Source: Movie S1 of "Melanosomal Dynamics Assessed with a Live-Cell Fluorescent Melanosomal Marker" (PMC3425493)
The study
The authors make a fluorescent marker for melanosomes, the pigment organelles of melanocytes, and use it to film them in live cultured cells, to track their movement, test the effect of UV, and watch transfer to keratinocytes.

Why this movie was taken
It is part of the basic description of melanosomes in unstimulated cells. It shows a distal extension of one live primary human epidermal melanocyte expressing OA1-GFP (lentiviral; the melanosomal membrane protein OA1 with GFP on its cytosolic end), shown in greyscale; bright spots are labelled melanosomes. TIRF microscopy lights only about 250 nm next to the coverslip, so a spot's brightness also depends on its depth. Single panel, one image per second, played at 10 frames per second; 301 frames, so about 5 min if each frame is one image. No clock is printed. Scale bar 8 µm. The boxes (B and C) mark areas enlarged in other movies; boxes, words and arrowheads were added by the authors. Which end faces the cell body is not stated.

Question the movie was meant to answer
Do the labelled melanosomes change position over time in this extension, and if so, how, in what direction and how fast?

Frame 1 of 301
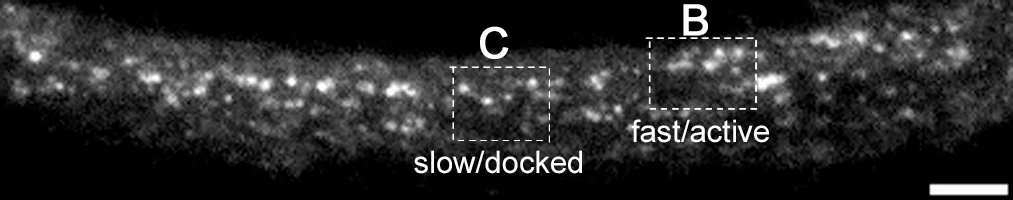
This melanocyte extension is a transport route and holding area for melanosomes, stocked here with many of them close to its adherent membrane. In skin, such arms deliver pigment to keratinocytes. Other work, mostly in mouse melanocytes, agrees that dynein on microtubules carries melanosomes toward the cell body, but disputes the rest: one model has kinesins deliver them outward and Rab27a, melanophilin and myosin Va tether them to cortical actin, another has myosin Va itself transport them outward along dynamic actin (PMC4131108, PMC5482976). Movement here therefore probably reflects competing motors and attachments, none of which is labelled.

OA1-GFP marks the melanosome's membrane rather than its melanin, so it can report organelles whatever their pigment content. Dozens of puncta occupy roughly 100 µm of the extension, some separate and others merged into clusters or short rows, such as the elongated patch in region B, where neighbours lie too close to resolve. They are denser toward one margin; the opposite side is dimmer, either because it holds fewer melanosomes or because they sit beyond the TIRF layer. The haze between puncta may be deeper melanosomes or OA1 in other membranes.

The authors call B fast/active and C slow/docked, but one frame cannot show motion. The next few minutes, in unstimulated conditions, will test whether neighbouring melanosomes travel, jitter or stay put, and in which direction.

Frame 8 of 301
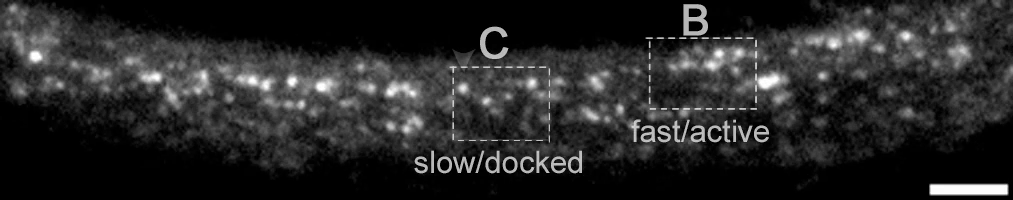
Most melanosomes are being held in place over these 7 s or so. The bright puncta along the dense margin, in region C and outside both boxes keep their positions relative to one another, and none of those I can follow makes a long run. From other work, motors on microtubules move melanosomes at several tenths of a micrometre per second or more, so an uninterrupted run would have covered a few micrometres. Tethering to cortical actin, probably through myosin Va, would explain the hold, but so would paused or opposing microtubule motors.

The clearest change is in region B, where by frame 5 the elongated patch has resolved into a small punctum and a longer neighbour, and the gap persists. At least two melanosomes were therefore probably lying side by side and shifted apart by well under a micrometre, although a change in depth could contribute. Nearby bright melanosomes barely move, so even this "active" region has not yet shown directed transport.

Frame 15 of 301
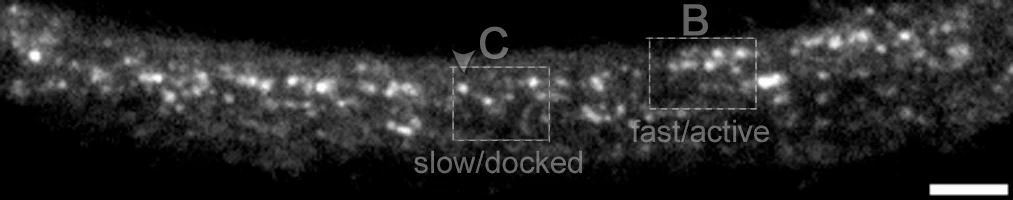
Melanosomes are still mostly held in place, with small local rearrangements rather than long-distance transport. In region C, the punctum under the arrowhead and its neighbours keep their spacing, as expected for docked organelles. The most obvious change is in a small cluster just outside C, away from the dense margin, where separate puncta regroup into a short, bright bar. Its members probably shifted by about a micrometre or less, or moved closer to the coverslip, since approach to the membrane also brightens a spot in TIRF.

In region B, the lower melanosome of the brightest pair goes from elongated to rounder, while a faint punctum nearby fades into the haze. Overlapping organelles shifting position or depth could explain both. The two objects that separated earlier move no farther apart, which favours brief jostling over the start of a run. Short motor pulls against tethers or confined diffusion would both fit, and no preferred direction has emerged.

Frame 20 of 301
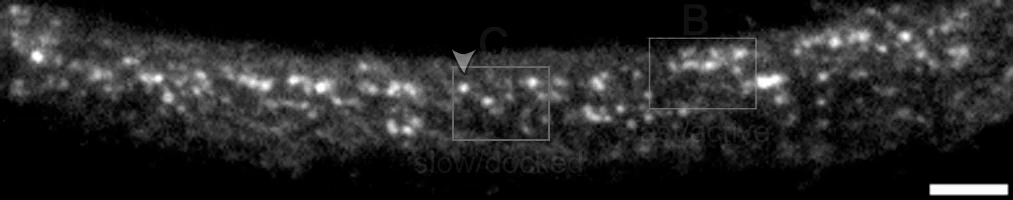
Melanosomes are still being jostled in place, and the small cluster just outside region C now shows that such rearrangements can reverse. The short bar it had formed bends and splits within about two seconds into two main puncta, which stay apart through frame 20. The members shift by roughly a micrometre or less, so the earlier regrouping was transient rather than a lasting merger or the start of a run. Weak tethers that let melanosomes wobble, or brief pulls by opposing motors, would both produce this.

In region B, neighbouring melanosomes in the row close up, again over short distances. The upper member of B's brightest pair changes more: it loses nearly half its brightness while edging about 0.4 µm toward C, as if rising from the coverslip as it loosens. In region C, a few micrometres from the restless cluster, the bright puncta keep their spacing. Restraint therefore probably differs locally, perhaps in tether number or actin organisation, rather than transport being switched on or off along the whole extension.

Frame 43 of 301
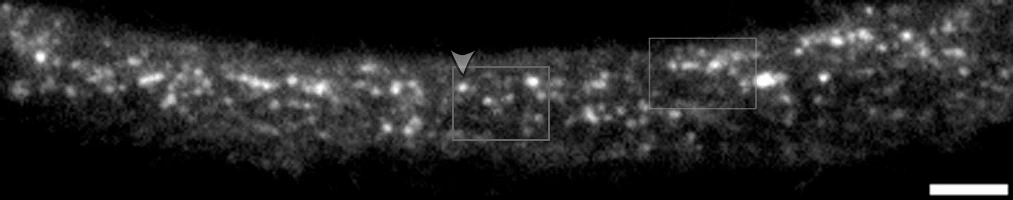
Most melanosomes are still confined, but the upper member of B's bright pair now makes a short directed move. It travels about 1 µm toward C between frames 20 and 30, at roughly 0.1 µm/s and dimmest on the way, then partly brightens and holds. A brief release followed by recapture would fit, and so would a motor pulling against resistance. Its pair partner stays put.

Several others come and go at the adherent membrane without travelling. Just outside region B, beyond its brightest neighbour, one faint punctum brightens by about frame 28 and then stays put. Near B's opposite lower corner another brightens in place, while a punctum on B's nearby edge drifts inward by less than a micrometre and fades. Since TIRF dims a melanosome as it rises from the coverslip, these probably record movement toward and away from the cortex, perhaps as tethers catch and release, though the label cannot show tethering itself.

The two main puncta of the restless cluster beside C spread slightly apart. In C, the arrowed melanosome and its bright neighbours hold position for over 40 s now, strengthening the case for docking, although dimmer puncta in the same box rearrange.

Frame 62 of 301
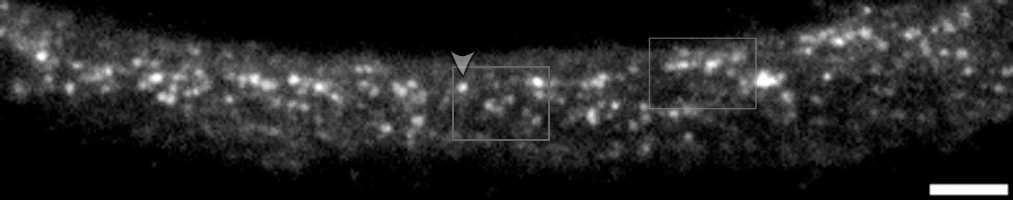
Melanosomes between regions C and B make short, slow displacements and then settle, rather than starting runs. One holds still until about frame 50, shifts by well under a micrometre over the next several seconds, mostly by frame 56, then nearly stops and looks brighter. A fainter one moves a similar distance toward a neighbouring row by frame 49, then stalls and fades. Move-and-hold behaviour fits a brief motor pull checked by a tether, or slipping between attachment sites, though confined diffusion could also produce it. Their shared direction is too little evidence for a transport bias.

Exchange with deeper cytoplasm probably continues: a punctum appears between C and B by frame 56 and persists, whereas one beyond B's brightest neighbour dims almost in place. The arrowed melanosome in C still holds, now for about a minute, but its bright boxmate shifts by roughly half a micrometre, so docking there is not absolute. In B, two neighbours close their gap again without travelling.

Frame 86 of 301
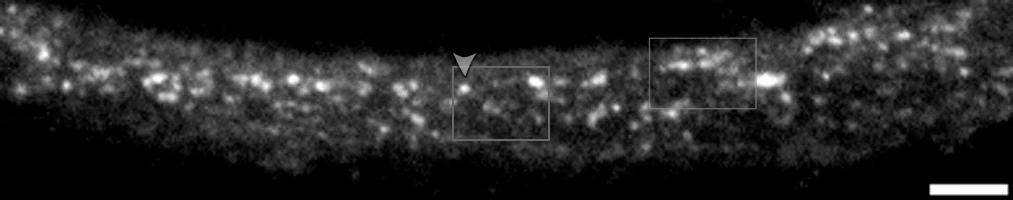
Melanosomes in region B make short, stalling moves, and one comes close to a directed step. From the side of B nearest its brightest neighbour, a melanosome appears to approach the central bright one by about a micrometre in 4 s, brightening as it arrives. It then creeps several tenths of a micrometre over the next 16 s and dims by frame 86. A brief motor pull followed by capture at the cortex would fit, though at this sampling I cannot exclude one organelle fading as another rises. The B row otherwise stays in place.

Between C and B, the faint melanosome that had edged toward C and stalled now reverses: between about frames 70 and 86 it goes back some 1.4 µm toward B, near 0.08 µm/s. Reversal of a single organelle suggests that opposing pulls act on it, though slow diffusion within a slack tether could also do this.

At B's lower edge, a punctum fades by about frame 70 and returns to nearly the same spot by frames 78 to 82, while a neighbour just below stays visible. That argues against general focus drift and suggests a tethered melanosome moving in depth, or being replaced at the same site.

In C, the arrowed melanosome barely moves, extending its hold to about 85 s, while dimmer boxmates fade.

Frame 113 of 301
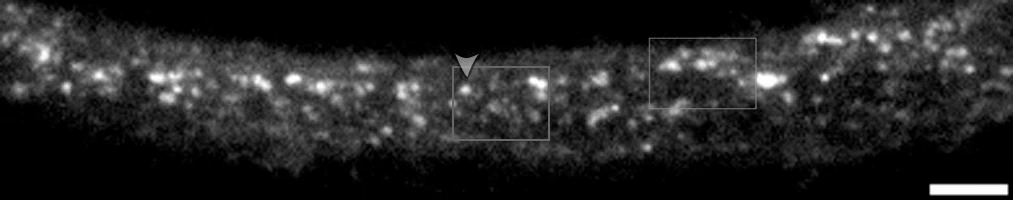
Melanosomes stay locally confined, and the same behaviour now shows in a ring-like cluster along the dense margin on the far side of C from B. Its upper members change from a slanted bar to a level row. The short strand beside them resolves into two melanosomes, one aligning with the row and the other remaining separate. The cluster itself goes nowhere, as if its members share a cortical or cytoskeletal scaffold while each shifts slightly on it.

Just beside the ring, one melanosome holds until about frame 95, moves some 0.7 µm toward the cluster by frame 109, then settles. That averages roughly 0.05 µm/s, well below known microtubule-motor runs, so slow actin-based movement, restrained pulling or confined diffusion fits better. Its neighbour fades nearly in place, and an adjacent elongated pair becomes one dimmer punctum, probably through depth change or overlap.

In C, the arrowed melanosome still holds at about 112 s, while B's row reshuffles without any clear run.

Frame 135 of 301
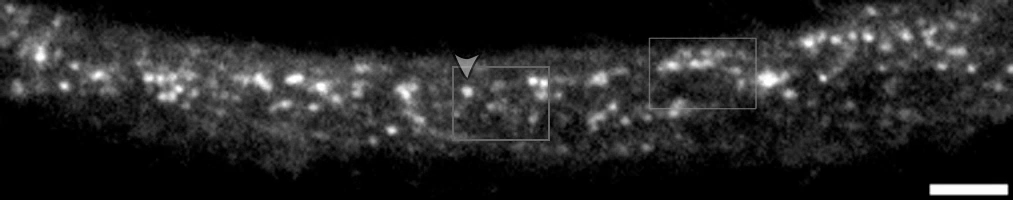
A melanosome on the far side of C from B now makes the best candidate so far for a directed run, against neighbours that stay put. Two dim melanosomes there close up into one elongated object by frame 124. By frame 128 they have apparently parted: one stays and brightens, while the other lies about 1.6 µm farther from C. By frame 131 a brighter punctum sits roughly another micrometre along, then barely moves through frame 135.

If this is one organelle, it moved at about 0.3 to 0.4 µm/s before stalling, fast enough for a microtubule motor and several times faster than the earlier drift near the ring. Its partner and nearby bright melanosomes hold still, so release was probably local. However, a faint punctum already lay near the endpoint, so its brightening could mimic arrival. Whether the run was toward the cell body is unknown.

In C, the arrowed melanosome still holds after about 134 s.

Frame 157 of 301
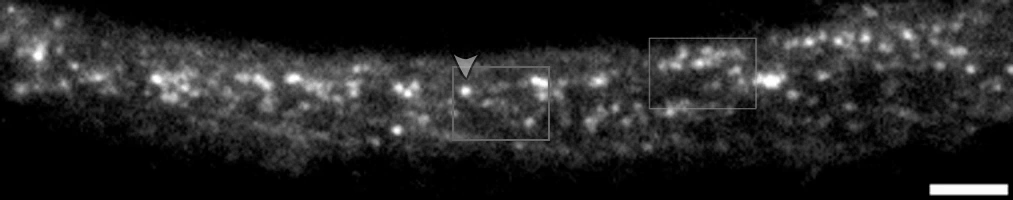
Melanosomes beyond C, on the side away from B, now leave the adherent zone piecemeal while close neighbours stay put. The apparent runner from the last interval does not run again. Its signal creeps another micrometre or so away from C over 22 s, spreading into a dim patch. At about 0.05 µm/s, that fits restrained drift or rising into deeper cytoplasm better than continued microtubule transport, and unequal fading of two overlapping melanosomes could mimic it. Its former partner also dims, almost in place.

Nearer the dense margin, a bright punctum elongates by frame 146 and by frame 157 has become several faint ones, probably a small cluster loosening or lifting. Two elongated neighbours about 3 to 6 µm away stay bright, arguing against general focus loss or bleaching and for local release.

B's row resolves into more separate puncta without a shared direction. In C, the arrowed melanosome still holds after about 156 s, whereas a lower boxmate brightens almost in place.

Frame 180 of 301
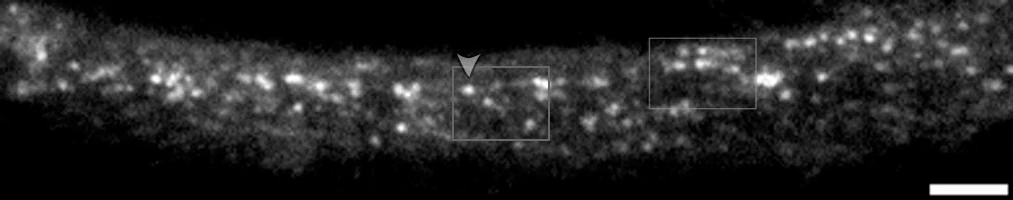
Melanosomes in a crowded cluster along the dense margin, beyond the ring from C, rearrange around a fixed member. The brightest one barely moves for 23 s, while a row of dimmer neighbours beside it reorganises between about frames 165 and 172 into a short slanted bar that lasts to frame 180. An elongated group below becomes more compact and tilts toward the bar. All shifts are about a micrometre or less. Members therefore seem restrained individually, some tightly and others with slack, rather than carried as a unit. Loose actin tethers or brief motor pulls could explain this, and depth changes may add to it.

Elsewhere, melanosomes still appear near the membrane without a visible run: a faint one brightens almost in place on the ring-facing-away side of this cluster, and another shows up beside B's brightest neighbour by about frame 165 and persists.

In C, the arrowed melanosome creeps by about 0.3 µm, so its docking, now nearly 180 s long, is tight but not rigid.

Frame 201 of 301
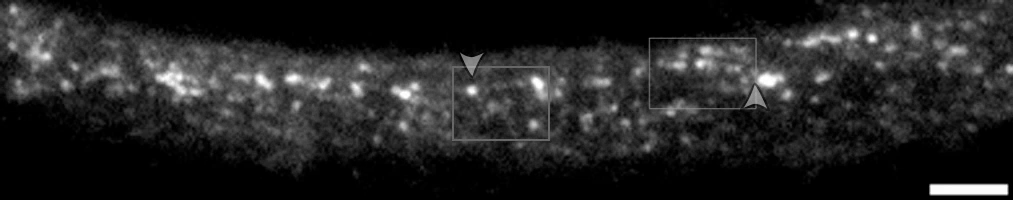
Melanosomes in the crowded cluster beyond the ring now pack together, and its formerly fixed member loses its separate position. This brightest melanosome holds until about frame 183. By frame 191 it and its neighbours have closed a gap of roughly a micrometre into one patch, and by frame 201 the patch extends into a slanted chain. The cluster itself does not travel, so its stability at one site does not require each member to be permanently fixed. Slack tethers or brief motor pulls still fit, with overlap in depth adding to the effect.

At B's edge, the authors' new arrowhead, present by frame 187, follows a melanosome beside the bright neighbour. Its slow shift into B, under a micrometre in about 14 s, suggests creeping rather than a microtubule run, though overlap hides the organelle.

In C, the arrowed melanosome creeps another 0.3 to 0.4 µm toward B by about 200 s, while a boxmate fades. Its docking site therefore probably allows gradual slippage.

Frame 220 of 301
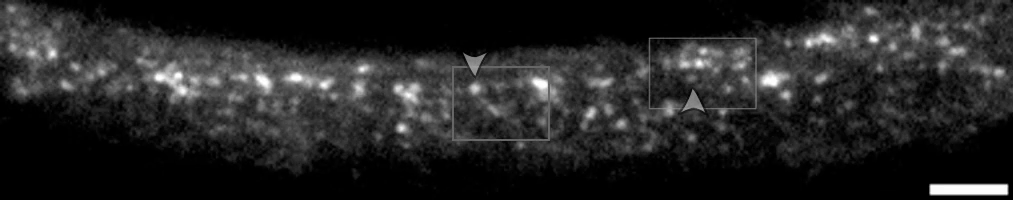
The melanosome that left B's bright neighbour now makes the clearest directed run so far, after a slow start. Its path, tracked by the authors' arrowhead, crosses B toward C by about 6.5 µm in 19 s, averaging 0.34 µm/s. It moves slowly until about frame 204, at roughly 0.4 µm/s through the middle, then slows after frame 217. It is dim and hard to separate from haze early on, but distinct by frame 214.

This persistence in one direction fits a motor carrying it along a continuous track after probable release from a tether. A microtubule motor is the usual candidate, but myosin V reaches about 0.5 µm/s unloaded in vitro (PMC7211485) and can move melanosomes far along actin in mouse melanocytes (PMC4131108), so speed alone does not identify the track. The bright neighbour and B's row stay behind, so the cytoplasm is not flowing at this speed. The earlier candidate beyond C went the same way, but without knowing the cell-body end I cannot call either movement outward or inward.

In C, the arrowed melanosome creeps only about 0.3 µm toward B and dims, perhaps lifting slightly, while its lower boxmate fades in place.

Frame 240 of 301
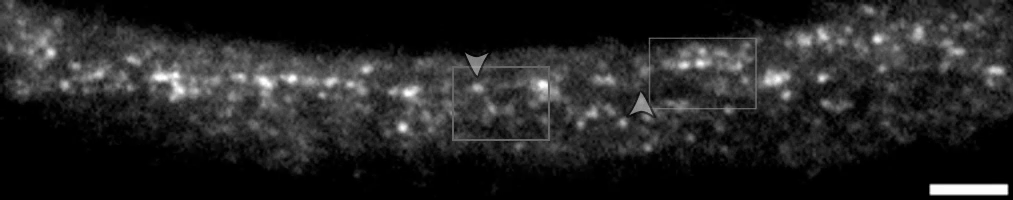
The runner in B keeps going toward C, completing about 12 µm in 39 s, so the slowing near frame 217 was a pause, not capture. It creeps until about frame 223, travels at roughly 0.35 µm/s to frame 230, crosses B's edge near frame 233 and almost stalls after frame 237. Slow phases between persistent runs suggest a motor repeatedly meeting resistance, perhaps from actin tethers or opposing motors. The organelle is distinct near frame 228 but faint afterwards, probably from depth changes along its path, so the late positions rest largely on the authors' arrowhead.

Its release remains individual: B's bright pair barely moves, while a punctum near B's lower edge spreads into a dim patch, shifting under a micrometre in the opposite direction. That argues again against bulk flow at running speed. B's brightest neighbour dims and begins to show two centres, so it is probably a stack of melanosomes starting to loosen.

In C, the arrowed melanosome creeps another 0.2 to 0.3 µm toward B and stays dim. At some 0.01 µm/s, it slips about thirty times more slowly than the runner, consistent with tethering.

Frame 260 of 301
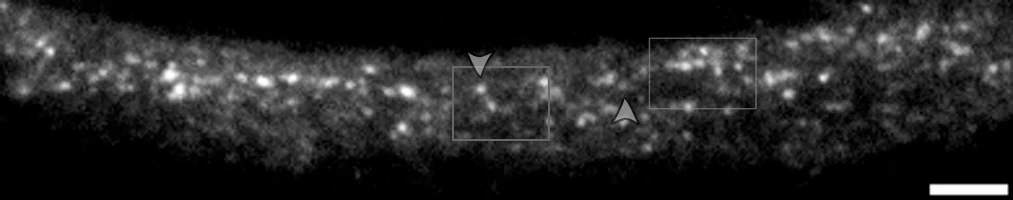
The runner resumes toward C after a long hold, so its near-stall was another pause. The authors' arrowhead moves only about 0.3 µm from frame 240 to 253, then roughly 1.5 µm by frame 260, or 0.2 µm/s and slower than its best runs. The melanosome is very faint during the pause; a weak punctum near the arrowhead by frame 257 is clearer at 260. Keeping its direction after about 15 s suggests that it stays engaged with a track of the same polarity, with tethers or opposing motors probably holding it meanwhile.

A bright melanosome less than 4 µm away stays fixed, so restart is local. Between the runner and C, a slanted pair compacts into a short arc without travelling.

B's brightest neighbour comes apart: its two centres separate from about 1 to 2 µm along the extension as the former patch dims, so it was several melanosomes packed together. They move apart slowly, while an isolated melanosome just beyond stays bright and fixed, which favours local loosening over general focus loss.

In C, the arrowed melanosome slips another 0.3 µm or so toward B, while its bright boxmate dims in place late on.

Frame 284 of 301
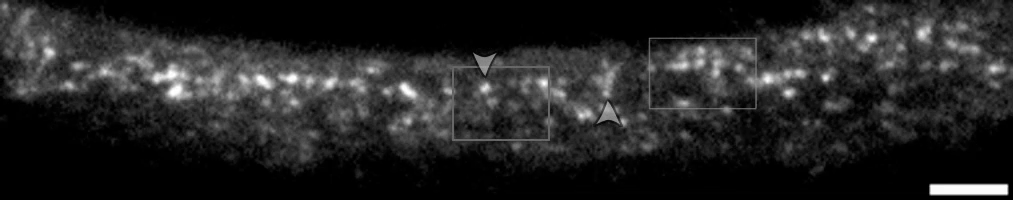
The runner's restart weakens into creep as it reaches a small melanosome cluster between B and C. It still heads toward C, covering about 1.1 µm by frame 268 (0.13 µm/s), then only 0.7 µm over the next 16 s (under 0.05 µm/s). Engagement with the same track against growing resistance would fit, from tethers, crowding or opposing motors.

A second melanosome makes the same journey's end. From just outside B's edge it moves about 2 µm toward C between frames 262 and 274, near 0.17 µm/s, fading on the way and brightening as it joins the cluster's B-facing end. This arrival makes the slanted bar seen by frame 276, which then becomes a fan whose tip meets the authors' arrowhead. Two melanosomes converging on one site suggests shared tracks or a capture zone there, though no cytoskeleton is labelled and overlap now hides the runner itself.

On B's far side, the loosened bright neighbour lengthens into a row of at least three melanosomes over some 4 µm, its free end moving away from C, opposite to both travellers.

In C, the arrowed melanosome slips about 0.4 to 0.5 µm toward B, still far below running speed. Beyond C, one bright punctum dims and breaks into fainter ones, while the elongated neighbour beside it persists, favouring local loosening or lifting.

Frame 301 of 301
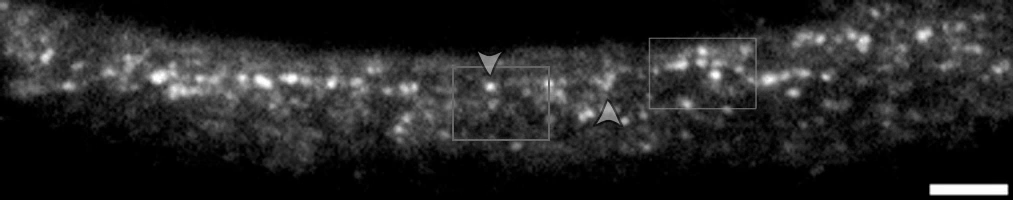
The runner has now stopped: the authors' arrowhead does not advance for 17 s, after the melanosome's journey of roughly 16 µm toward C. Capture beside the small cluster would fit, but earlier pauses also ended in restarts, and overlap still hides the organelle.

In C, the arrowed melanosome slips about 0.6 µm toward B by frame 295, its fastest creep yet at some 0.05 µm/s, then nearly holds and looks brighter. Its attachment therefore allows slow, persistent slippage, opposite to the runner, so displacement in this extension is bidirectional. The row beside B lengthens the same way and now shows four melanosomes, while inside B one melanosome brightens by about half almost in place, probably by settling closer to the coverslip.

In the crowded cluster beyond the ring, an upper pair condenses into one patch between frames 295 and 298, while the melanosomes below spread along the extension by about a micrometre and dim. Nearer C, a bright elongated object fades by about frame 293, probably lifting or loosening.

Over five minutes, most labelled melanosomes stayed locally restrained while rare individuals ran, consistent with tethers and motors competing organelle by organelle.

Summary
This melanocyte extension acts as both holding area and transport route: most melanosomes stay restrained near the adherent membrane while a few travel. From other work, dynein on microtubules carries melanosomes inward, while myosin Va on actin either tethers them or carries them outward, and kinesin's role is disputed (PMC4131108, PMC5482976); none of these was labelled here.

For the first two minutes, melanosomes mainly jostled, regrouped and changed brightness over about a micrometre or less; one in B moved about 1.6 µm toward C by 30 s, and one between C and B reversed direction. A short run occurred beyond C at about 125–131 s. From about 187 s, the arrowed melanosome in B crept away from its bright neighbour, then ran toward C at up to about 0.4 µm/s. It paused near 240–253 s, resumed, slowed and stopped by 284–301 s, after about 16 µm. A second melanosome covered 2 µm to the same cluster at 262–274 s. Meanwhile, C's "docked" melanosome slipped toward B, ending nearly 3 µm from its start, and B's bright neighbour opened into a row. Others nearby held still, so running was controlled organelle by organelle rather than by cytoplasmic flow.

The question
Partly answered. Labelled melanosomes do change position, mostly by local jostling: about 60% of puncta trackable through the last 100 s ended within 0.5 µm of their starting position along the extension. Frames 187–284 show the one long run: toward C, averaging about 0.17 µm/s with pauses and 0.3–0.4 µm/s at its fastest; the authors give this melanosome 0.34 µm/s. The three shorter runs I could follow went the same way. Slow displacement is bidirectional but favours the other direction: of puncta that shifted more than 0.5 µm along the extension in the last 100 s, 31 went from C's side toward B's and 13 the reverse. C's arrowed melanosome is the clearest, at about 0.01–0.02 µm/s net, mostly after frame 157; the authors' 0.09 µm/s for it probably includes jitter. Four runs cannot establish a transport bias. The cell-body end is unstated, so outward and inward remain unassigned. The runner's dimness makes some positions depend on the authors' arrowhead, and crowding and depth changes limit tracking elsewhere.

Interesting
1. The "docked" melanosome in C slips persistently, faster after about 157 s, and most other slow movers creep the same way while some neighbours stay fixed. Its tether may slide, myosin Va may pull it slowly, or patches of cortex may flow. I am confident of the slip, not the cause. Tracking it with labelled F-actin, then inhibiting actin turnover or myosin Va, would separate these.

2. The runner restarts in the same direction after a roughly 15 s hold, and a second melanosome follows to the same cluster, suggesting a track with fixed polarity. I am moderately sure, because the runner was faint while paused. Its speed suits microtubule motors but also myosin V (PMC7211485). Two-colour imaging with labelled microtubules and actin, plus kinesin, dynein or myosin Va inhibition, would test this.

3. Clusters along the dense margin persist while their members rearrange. Late on, B's bright patch opens into a row, and by frame 301 many melanosomes between the far end and C also line up along the extension. A shared cytoskeletal track or scaffold could organise them. I am fairly sure of the persistence but unsure of the scaffold, since depth changes alter which melanosomes appear. Combined TIRF and volumetric imaging with labelled actin and microtubules would test it.

